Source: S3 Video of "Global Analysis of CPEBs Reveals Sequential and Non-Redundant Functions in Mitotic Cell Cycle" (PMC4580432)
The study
CPEB1 to CPEB4 are RNA-binding proteins that regulate poly(A) tail length and translation of mRNAs carrying a CPE sequence. The authors knock down each one separately in human HEK-293 cells, using stable IPTG-inducible shRNAs, and test what each does in cell division.

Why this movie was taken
It is one of a set of five (control and four knockdowns) following chromosomes in living cells. Here the cells express the CPEB2 shRNA. They were induced with IPTG for two days, transfected with a fluorescent histone H2B plasmid, and filmed one day later. The single grey channel is H2B, which marks chromatin; the caption calls it H2B-GFP, but the text describes a red fusion (Methods: mKate2-H2B). One panel, 66 frames of 184 x 182 pixels. Images were acquired every 10 min, probably one per movie frame; no clock is printed. Scale not given.

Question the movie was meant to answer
When CPEB2 is depleted, do cells divide, what does their chromatin look like as they do so, and how long does each stage last?

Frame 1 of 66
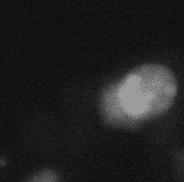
These human HEK-293 cells carry an shRNA against CPEB2, induced about three days ago, and fluorescent H2B built into their nucleosomes reports where chromatin is and how tightly it is packed. In a normal division, chromatin condenses, the nuclear envelope breaks down, spindle microtubules align the chromosomes on a plate, and sister chromatids separate once every kinetochore is attached. Two nuclei then re-form and cytokinesis splits the cell. Mitosis depends on timed protein synthesis as well as degradation, and CPEB proteins can tune that synthesis by lengthening or shortening poly(A) tails on CPE-containing mRNAs. The experiment asks which of these steps fails or slows without CPEB2.

The main object is best read as two interphase nuclei that partly overlap at different depths. Each is a rounded, fairly evenly labelled body, and the saturated mass lies mainly where they cross, where their signals would add beyond what the image can display. A mitotic cell is the alternative: the mass could be a thick plate across a rounded cell whose weaker H2B signal is unincorporated histone in the cytoplasm. Clipping hides any internal structure, so the test will be whether the bright mass follows the overlap as the two bodies move.

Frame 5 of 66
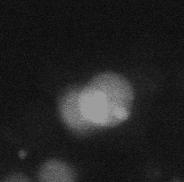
The main object keeps behaving as two overlapping interphase nuclei rather than a mitotic cell. Two rounded, weakly labelled bodies persist, one clearly larger than the other, with an evenly labelled neighbouring nucleus coming further into view. The saturated mass stays mostly in the zone where the two meet and changes shape as they shift and turn, as summed signal from overlapping nuclei would. A true plate should hold its form better.

Smaller bright foci lie outside that zone: two are distinct at frame 2, and one sits near the edge of the larger body afterwards. They could be a micronucleus or nuclear lobe lying over the nucleus, or dense chromatin; unaligned chromosomes are possible only if the cell is mitotic after all.

Over about 40 minutes, no paired chromatid masses separate. In interphase nuclei this is expected and is not evidence of mitotic arrest, so the CPEB2 question awaits a clear mitotic entry.

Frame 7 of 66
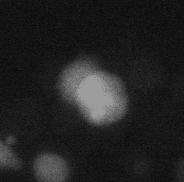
The two interphase nuclei overlap more deeply through another 20 minutes or so, and their dense patch stays as one mass with no separation into paired sister sets. They also change places: the smaller nucleus swings round the larger one between frames 5 and 7, and the saturated patch turns with the overlap, as summed signal should.

The outlying focus is no longer separate at frame 6, and by frame 7 the patch carries a lobe reaching the outer edge of the larger nucleus. The focus and the overlap have probably come into line as the nuclei roll, so the lobe would be the same micronucleus, nuclear lobe or dense chromatin seen earlier. A late chromosome joining a plate would look similar, but both bodies keep the rounded outline of nuclei. Overlap alone does not explain the lobe, so a mitotic cell with poorly aligned chromosomes remains a weaker possibility.

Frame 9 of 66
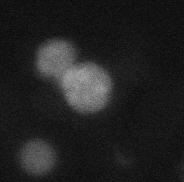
The two rounded bodies are now clearly separate interphase nuclei, each filled with fairly even H2B signal and no condensed chromosomes. The saturated mass largely disappears within one frame, just as the nuclei slide from heavy overlap to bare contact. Summed signal would vanish this way, and the neighbouring nucleus keeps about the same brightness, so a general drop in exposure is unlikely.

Mitotic exit without segregation is a weaker alternative: chromatin usually takes longer than about 10 minutes to decondense, and the second body was present beforehand. Overlap does not explain everything, because the larger nucleus keeps a brighter patch and an edge lobe at frame 8, both fainter by frame 9. These may be a folded lobe or local dense chromatin turning out of view.

The larger nucleus may hold more DNA, as in G2 or polyploidy, or simply lie flatter. No division has yet been seen, so CPEB2's role remains untested here.

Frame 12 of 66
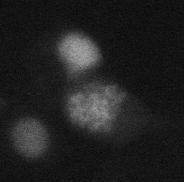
The larger nucleus has probably entered mitosis, with its envelope breaking down between frames 11 and 12. Its chromatin is fairly smooth and round-edged at frame 11, then within about 10 minutes becomes coarse clumps with a ragged outline, as expected when condensed chromosomes are no longer held by an intact envelope and lamina. A faint H2B haze now extends to one side, probably unincorporated histone spreading into the cytoplasm, though an out-of-focus neighbour could contribute. Early apoptosis is less likely, since it usually gives smooth, dense balls. The nucleus's large size fits the G2 DNA content I suggested earlier.

The saturated patch returned at frame 10 only where the two nuclei overlapped again, and went as they parted, which strongly supports summed signal. The smaller nucleus stays smooth and interphase-like; its brighter, more compact look may reflect turning or focus.

Frame 12 therefore gives a usable start for timing alignment and anaphase without CPEB2.

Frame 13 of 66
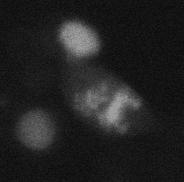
The mitotic cell is probably in prometaphase, with its spindle gathering condensed chromosomes from where the nucleus was. Within about 10 minutes the coarse clumps have become a dense band with two arms curving around a chromatin-poor pocket, plus a dimmer, looser group on the band's other side. The band may be a plate starting to form, seen edge-on, and the pocket may hold a spindle pole, since chromosomes often curve around a pole before they align; tubulin is not labelled, so this is a guess. The looser group would then be chromosomes not yet aligned, or lying out of focus.

Anaphase is the main alternative, but the two groups are unequal in compactness, and separation so soon after envelope breakdown would be very early. H2B haze now surrounds both groups, strengthening the case for envelope breakdown. Both neighbouring nuclei stay smooth and interphase-like. Incomplete alignment this early is normal, so it says nothing yet about CPEB2 loss.

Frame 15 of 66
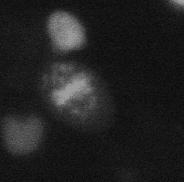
The spindle has now drawn most chromosomes onto a metaphase-like plate, probably through kinetochore attachment to microtubules from both poles and motor-driven congression. At frame 14 the dense band still bends around the pocket and carries an arm. By frame 15 it is a straight, compact bar across the middle of the cell, so most of the ordering falls within about 10 minutes. A single bar rules out the anaphase alternative I kept at frame 13.

Alignment looks incomplete. Weaker, uneven H2B signal, partly ring-like, remains on both sides of the plate, where the poles should lie. It is probably chromosomes still held around the poles, although out-of-focus plate edges and dispersed histone could contribute. One unattached kinetochore can keep the spindle checkpoint on, so such stragglers would delay anaphase. About 30 minutes after envelope breakdown, this is still within normal timing; only persistence of these chromosomes, compared with control cells, would point to CPEB2 loss.

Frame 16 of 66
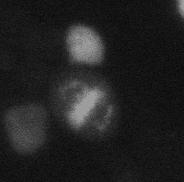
The spindle now holds a well-formed metaphase plate: the chromosome bar has become straighter, more even and smoother at its ends, so the chromosomes at its edges have probably been pulled into line during these 10 minutes. The plate has also turned by roughly 25 degrees, and the weak H2B arcs on either side have turned with it. They therefore probably belong to the spindle's geometry rather than to an out-of-focus neighbour.

Each arc is now separated from the plate by a clearer dark gap, about where a half-spindle should lie. The arcs could be chromosomes stranded near or behind the poles, which the grainy brighter spots in one arc favour. However, their near symmetry also suits unincorporated H2B in cytoplasm outside a spindle that excludes it, so my leaning toward stragglers at frame 15 was too firm. Sister chromatids have not separated about 40 minutes after envelope breakdown, still not clearly a delay. Both neighbouring nuclei remain in interphase.

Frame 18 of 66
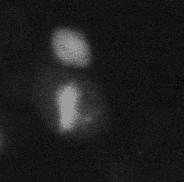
The spindle is probably still collecting late chromosomes, bringing them from near the poles onto the metaphase plate. One polar arc fades almost completely by frame 17, leaving a little signal beside the plate, while the other breaks into separate spots. By frame 18 only one small cluster remains, close to the plate, and more of the plate is saturated. A faint, even H2B haze persists around it, so dispersed histone poorly explains the arcs. This moves me back toward stragglers, although a focus change as the spindle turns could also hide some of them.

The plate swings about 35 degrees, mostly in the last 10 minutes. Cortical dynein pulling on astral microtubules commonly turns spindles this way, but rotation of the whole cell would look the same.

About an hour after envelope breakdown, sister chromatids remain together. The control cell of this series separates its chromatids about 50 minutes after breakdown, so this cell is only slightly later so far. Even one unattached chromosome could keep the checkpoint active.

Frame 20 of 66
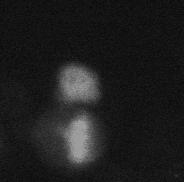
The CPEB2-depleted cell is still before anaphase, and its metaphase plate is not fully stable. By frame 19 one end has bent toward a pole, and by frame 20 the chromatin is again a single, nearly straight bar, somewhat broader. Unbalanced microtubule pulling on chromosomes at the plate's rim could cause such a bend, but a tilted plate would also look hooked. The plate also rocks one way and back, so the spindle or whole cell keeps turning.

Weak H2B signal appears near both half-spindles at frame 19. At frame 20 distinct spots are lost, leaving a small bulge on the plate and a haze. The steady collection of stragglers I proposed at frame 18 is therefore less certain. A late chromosome may be joining at the bulge, but the neighbouring interphase nucleus also dims and blurs, so focus has probably shifted.

About 80 minutes after envelope breakdown, sister chromatids have not visibly separated. The control cell of this series needed about 50 minutes, so this metaphase is now longer, as an active checkpoint would make it. One cell of each kind cannot show that CPEB2 loss is the cause.

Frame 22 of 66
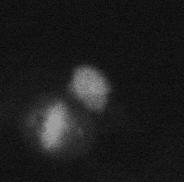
The CPEB2-depleted cell is still held before anaphase, about 100 minutes after envelope breakdown, with its spindle keeping a single plate that has not split into two chromatid sets. The plate swings by about 60 degrees by frame 21 and most of the way back by frame 22. The neighbouring nucleus turns much less, so the rotation belongs to the spindle or its cell, probably through uneven cortical pulling on astral microtubules or rolling of the loosely attached round cell.

Faint H2B spots are visible again, one beyond the plate at frame 21 and one on each side at frame 22. The clearest spot appears to turn with the plate and stays about where a pole should lie. This favours chromosomes lingering near the poles, so the loss of signal at frame 20 was probably a focus effect rather than completed alignment. Histone-rich cytoplasm outside the spindle could explain the haze, but less easily the compact spots. Such stragglers could keep the checkpoint active, though the plate's broader look at frame 22 may only be tilt.

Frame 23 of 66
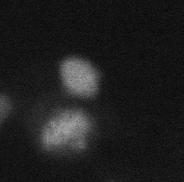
The plate in the CPEB2-depleted cell has probably tipped over as its spindle turns, so we now see it more nearly face-on. Within about 10 minutes the narrow, saturated bar becomes a mass about 1.3 times as broad, dimmer and grainy, with a notch and a side lobe. A disc of chromosomes looks wider and dimmer when tilted, because less chromatin is stacked along the line of sight, and this spindle was already swinging strongly. In HeLa cells, aligned plates whose spindle had rotated out of the image plane also looked as if their chromosomes had dispersed [PMC6320846]. The polar spots are no longer distinct, as expected if the poles now lie above and below the plate, and the broadening at frame 22 may have been the start of the tilt.

Real loss of alignment is the main alternative: chromosomes may have slipped off the plate, with the lobe as an escaping group. Early anaphase seen obliquely is possible, but there are no two matching sets. Exit without segregation would also give broader, dimmer chromatin, though a smooth nuclear outline is missing. At about 110 minutes, a return to a narrow bar would support tilting.

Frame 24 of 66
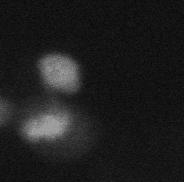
The CPEB2-depleted cell is probably still in metaphase about two hours after envelope breakdown, with its chromosomes again seen as one compact plate. The broad, notched mass has returned to a narrower, partly saturated bar within about 10 minutes, as I said tilting would predict. True scattering followed by rapid realignment is possible but less likely, since the side lobe went at the same time. The bar is still thick with soft edges, so it may remain partly tilted or carry poorly aligned chromosomes.

Weak H2B haze spreads well beyond the bar, mostly to one side, probably dispersed histone in the cytoplasm. This weakens the case for mitotic exit, because a re-formed nucleus should be rounder and more even. No second chromatid set is visible, so anaphase is still unsupported.

The mitotic cell and the smaller interphase nucleus moved together while the third nucleus hardly shifted, so these two cells are probably attached. The long wait fits an active checkpoint, but its cause remains open.

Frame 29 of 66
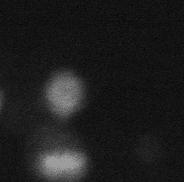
The CPEB2-depleted cell is still held before anaphase about 170 minutes after envelope breakdown, its chromosomes gathered on one plate while the spindle, or the whole round cell, keeps tumbling. The plate swings to a steep diagonal at frame 25, becomes a broad, dim, grainy disc at frame 26, then returns as a bar that turns by about 70 degrees through frames 27 to 29. This second reversible widening makes a face-on plate the best explanation at both frames 23 and 26, and argues against repeated scattering or mitotic exit. Poor attachment could be enough: HEK-293 and HeLa cells grown as spheroids also turn their metaphase plates, which was judged unusual for flat culture [PMC5438690].

Distinct polar spots are no longer evident, leaving only diffuse H2B haze. Stragglers are therefore a weaker explanation for the wait than I suggested at frame 22, although blur could hide them. Aligned chromosomes with faulty attachments could keep the checkpoint on; a failure to activate APC/C, which triggers cohesin cleavage, could also hold chromatids together. Neither is tested here. The wait is already more than three times the roughly 50 minutes from breakdown to anaphase in the control cell of this series.

At frame 29 the cell lies against the edge of the field, so a chromatid set moving beyond it would be missed.

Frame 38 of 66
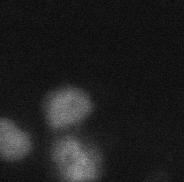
The CPEB2-depleted cell has probably left mitosis, its condensed plate giving way to decondensed chromatin in a re-formed envelope. At frame 30 the bar opens into a broad, dim disc with a darker centre, as at the two earlier tilts; by frame 31 it is a short, thick, bright mass, as saturated as the tilted bar of frame 27, so the cell may still be in metaphase then. No narrow bar returns afterwards. The chromatin is mottled and lobed at frames 33 to 35, and at frames 35 to 36 dimmer lobes flank a brighter middle. By frame 38 it is smoother, round-edged and close to its interphase neighbours in brightness. The H2B haze also shrinks from frame 30 onward, as expected if histone returns to nuclei, though focus could contribute.

Whether chromatids segregated is unclear. The brighter ridge between dimmer lobes at frames 35 to 38 would suit two overlapping daughter nuclei, after an anaphase along the line of sight or at the cropped edge. One lobed nucleus, formed by slippage without segregation, would look similar; later separation would decide. Exit probably began roughly 170 to 210 minutes after envelope breakdown, three to four times the control cell's roughly 50 minutes to anaphase. That is a long mitosis, but one cell of each kind cannot tie it to CPEB2.

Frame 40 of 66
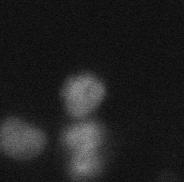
The CPEB2-depleted cell stays out of mitosis, and its chromatin now looks more like two re-formed nuclei lying close together. As the cell turns and comes further into the field, the diagonal ridge and flanking lobes of frame 38 give way, mostly between frames 39 and 40, to a broad rounded body joined at a waist to a smaller one with a bright spot. Each is smaller than the interphase nuclei nearby, as daughters with half the DNA would be. This raises the chance that chromatids did segregate, in an anaphase hidden by the viewing angle or the cropped edge.

The H2B signal remains continuous across the waist, however. Partial overlap and blur could explain that, but so could a chromatin bridge or one bilobed nucleus formed by slippage. The bodies' unequal size may reflect tilt or unequal segregation. A dark gap opening between them would favour true division; cytokinesis cannot be seen with H2B alone. Both neighbouring nuclei stay in interphase.

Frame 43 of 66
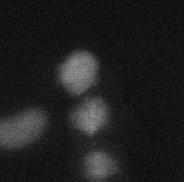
The CPEB2-depleted cell has most likely divided after all, and its two daughter nuclei now move apart as the young cells probably respread. The waist of frame 40 thins to a faint link at frame 41. By frames 42 to 43 the nuclei lie about half a nuclear diameter apart, and by frame 43 the zone between them is almost dark, so most of the separation takes about 20 minutes. The chromatin was already decondensed, so this is not anaphase, which must have come earlier, hidden by the viewing angle or cropped edge. Slippage into a single bilobed nucleus is now unlikely, although a second cell entering from the edge is not fully excluded.

The larger daughter's nucleus tapers toward its sister at frames 42 and 43, and weak signal lies along that line at frame 42. A thin chromatin bridge could pull out such a tip, but so could tension from an intercellular bridge, or blur. The modest size difference may be tilt. Separation of the nuclei suggests that a furrow formed between them, but neither furrowing nor abscission can be judged from H2B.

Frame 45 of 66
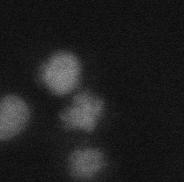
The two probable daughters of the CPEB2-depleted cell stay separate, and their nuclei are probably expanding and reshaping in early G1 as the envelope grows and chromatin loosens. The sister's nucleus becomes broader, blunter and a little dimmer while its total H2B signal hardly changes, as expected if the same H2B spreads over a larger area.

The larger daughter's nucleus still tapers toward its sister at frame 44. By frame 45 it has several blunt corners and a shallow notch, and no H2B strand is visible across the gap. A single chromatin bridge pulling out a tip is therefore less likely than at frame 43. The angular outline could come from cytoskeletal forces during respreading or from uneven envelope re-formation around poorly grouped chromosomes, so it does not prove missegregation.

The gap barely changes, at about half a nuclear diameter, so the nuclei are not yet moving far apart. The neighbouring nuclei remain smooth and in interphase.

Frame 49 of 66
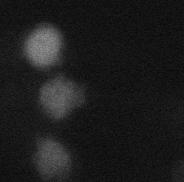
The probable daughters of the CPEB2-depleted cell remain in interphase, and their nuclei are probably still expanding and remodelling in early G1 as they import protein and chromatin loosens. Over about 40 minutes the larger daughter's nucleus loses its notch and fills out, mostly by frame 47, and its H2B signal dims while the attached interphase neighbour stays about as bright. Dilution of the same histone over a larger nucleus would explain this, though a focus shift could contribute.

Some irregularity persists: a blunt corner faces the sister through frames 46 to 49, and a dimmer side lobe shows at frame 49. The sister's nucleus becomes more oval, so both are probably being shaped by cytoskeletal forces as well as by growth. No H2B strand crosses the narrow gap and no separate micronucleus is resolved, so gross missegregation is not evident, but blur could hide small fragments or a thin bridge. The daughters stay close together as the group drifts, leaving completion of cytokinesis undecided.

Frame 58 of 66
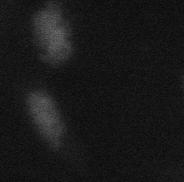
The probable daughters of the CPEB2-depleted cell remain in interphase, and their nuclei are probably being flattened and stretched as the young cells spread and move apart. The gap between the nuclei roughly doubles by frame 55, from about half a nuclear diameter to about one, as separate cells would allow. The sister's nucleus narrows from an oval to a long, tapered shape, mostly by frames 51 to 52, then holds it. A shape this lasting suits tension transmitted from the cytoskeleton to the nuclear envelope, although a nucleus turned edge-on could look similar.

The larger daughter's nucleus is less stable: it is triangular at frames 51 to 53, rounder at 55, then elongated with a brighter ridge and a side notch by 58. A folded or lobed envelope left by an imperfect mitosis could do this, but the daughters of the control cell in this series also become triangular and elongated, so shape alone is no sign of a faulty division. Its corner toward the sister disappears and no H2B strand spans the gap, again weakening the bridge idea. The larger nucleus dims slightly as it spreads, while the sister's brightness hardly changes. No condensation or fragmentation indicates death or another mitosis.

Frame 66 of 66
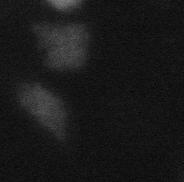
The two probable daughters of the CPEB2-depleted cell stay in interphase to the end of the movie, and their nuclei are probably still being flattened and pulled into shape by the cytoskeleton as the cells spread. The larger daughter's nucleus loses its brighter ridge and becomes broad, dim and nearly square by frame 62. At frames 64 to 66 it has a pointed corner facing away from its sister, with an indented side. Its total H2B signal stays about constant while its area grows, so it dims because it flattens, not because it loses histone. Changing outlines like these suit a soft nucleus under shifting tension better than a fixed fold, though tilt could contribute. The sister's nucleus stays elongated and tapered.

The daughters move closer at frame 60 and apart again by frame 63, as two separate cells crawling in contact might. The larger nucleus holds about 25% more H2B than its sister, whereas the control cell's daughters share theirs equally. Chromosomes may have been divided unevenly, but focus differences or a misassigned sister could also explain it.

Overall, this cell aligned its chromosomes, stayed about three hours in mitosis and probably divided, but anaphase was never clearly seen. The control cell took about 50 minutes from breakdown to anaphase. That suggests slow metaphase-to-anaphase progression here, though one cell of each kind cannot prove that CPEB2 loss caused it.

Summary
CPEB proteins tune translation of CPE-containing mRNAs, so losing CPEB2 could disturb the timed protein supply that mitosis needs. H2B shows only the chromatin. Times assume 10 minutes per frame.

The bright mass at frame 1 was the overlap of two interphase nuclei. One of these cells entered mitosis at frames 11–12, about 110 minutes into the movie, when its smooth chromatin broke into ragged clumps. By frame 13 the spindle was probably gathering chromosomes around a pole, and by frames 15–16, 30–40 minutes after envelope breakdown, most lay on a plate. Weak H2B signal near the poles may have been late chromosomes.

The cell then stayed before anaphase until at least frame 29, about 170 minutes after breakdown, and perhaps until frame 31, while its plate repeatedly turned and tipped. Chromatin probably decondensed over frames 31–38. Two bodies joined at a waist at frame 40 separated by frames 42–43. These probable daughters' nuclei stayed in interphase, spread, reshaped and moved further apart until frame 66.

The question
Partly. One CPEB2-depleted cell probably divides. It condenses and aligns its chromosomes (frames 12–16), keeps an unsplit plate for more than two hours (frames 16–29), and ends as two nuclei (frames 40–43). Breakdown to a plate takes 30–40 minutes, and breakdown to exit roughly 170–210 minutes. In the companion movies, taking the same interval, the control cell needs about 20 minutes to a plate and 50 to anaphase; one CPEB3-depleted and one CPEB4-depleted cell reach anaphase in about 30 and 40 minutes. The slow step here therefore comes mainly after most chromosomes align, although a few may remain unaligned.

Anaphase was never clearly seen, because the cell tumbled and lay at the cropped edge, so segregation accuracy and anaphase length are unknown. Cytokinesis is only inferred. Single cells, with no rescue, cannot show that CPEB2 loss caused the delay.

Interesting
1. The plate swings by up to about 60 degrees and appears face-on at least twice (frames 18–29, perhaps again at 30). Cortical dynein may be unbalanced, or a poorly attached round cell may be rolling; plates also turn in HEK-293 and HeLa spheroids [PMC5438690]. In HeLa cells, spindle rotation accompanied a checkpoint-dependent delay and made aligned plates look dispersed [PMC6320846]. The turning is clear; its cause is uncertain. Filming tubulin, membrane and H2B in 3D, with dynein perturbed or adhesion restored, would separate the two.

2. H2B spots and arcs persist near the probable poles (frames 15–22). They may be chromosomes stranded there, keeping the checkpoint active, or histone-rich cytoplasm outside the spindle. A few unattached polar chromosomes could delay anaphase moderately [PMC9101661]. I moderately favour stragglers, at least early on. Kinetochore, Mad2 and centrosome markers would decide, and brief Mps1 inhibition would test whether the checkpoint causes the wait.

3. The larger daughter keeps about 25% more H2B than its sister (frames 49–66), whereas the control daughters share theirs equally. Uneven segregation is possible; so are focus differences or a sister that is really another cell. Their angular, tapered shapes are not a sign of it, since control daughters look similar. Counting chromosomes by FISH or centromere marks in sister pairs, over many cells, would test it.

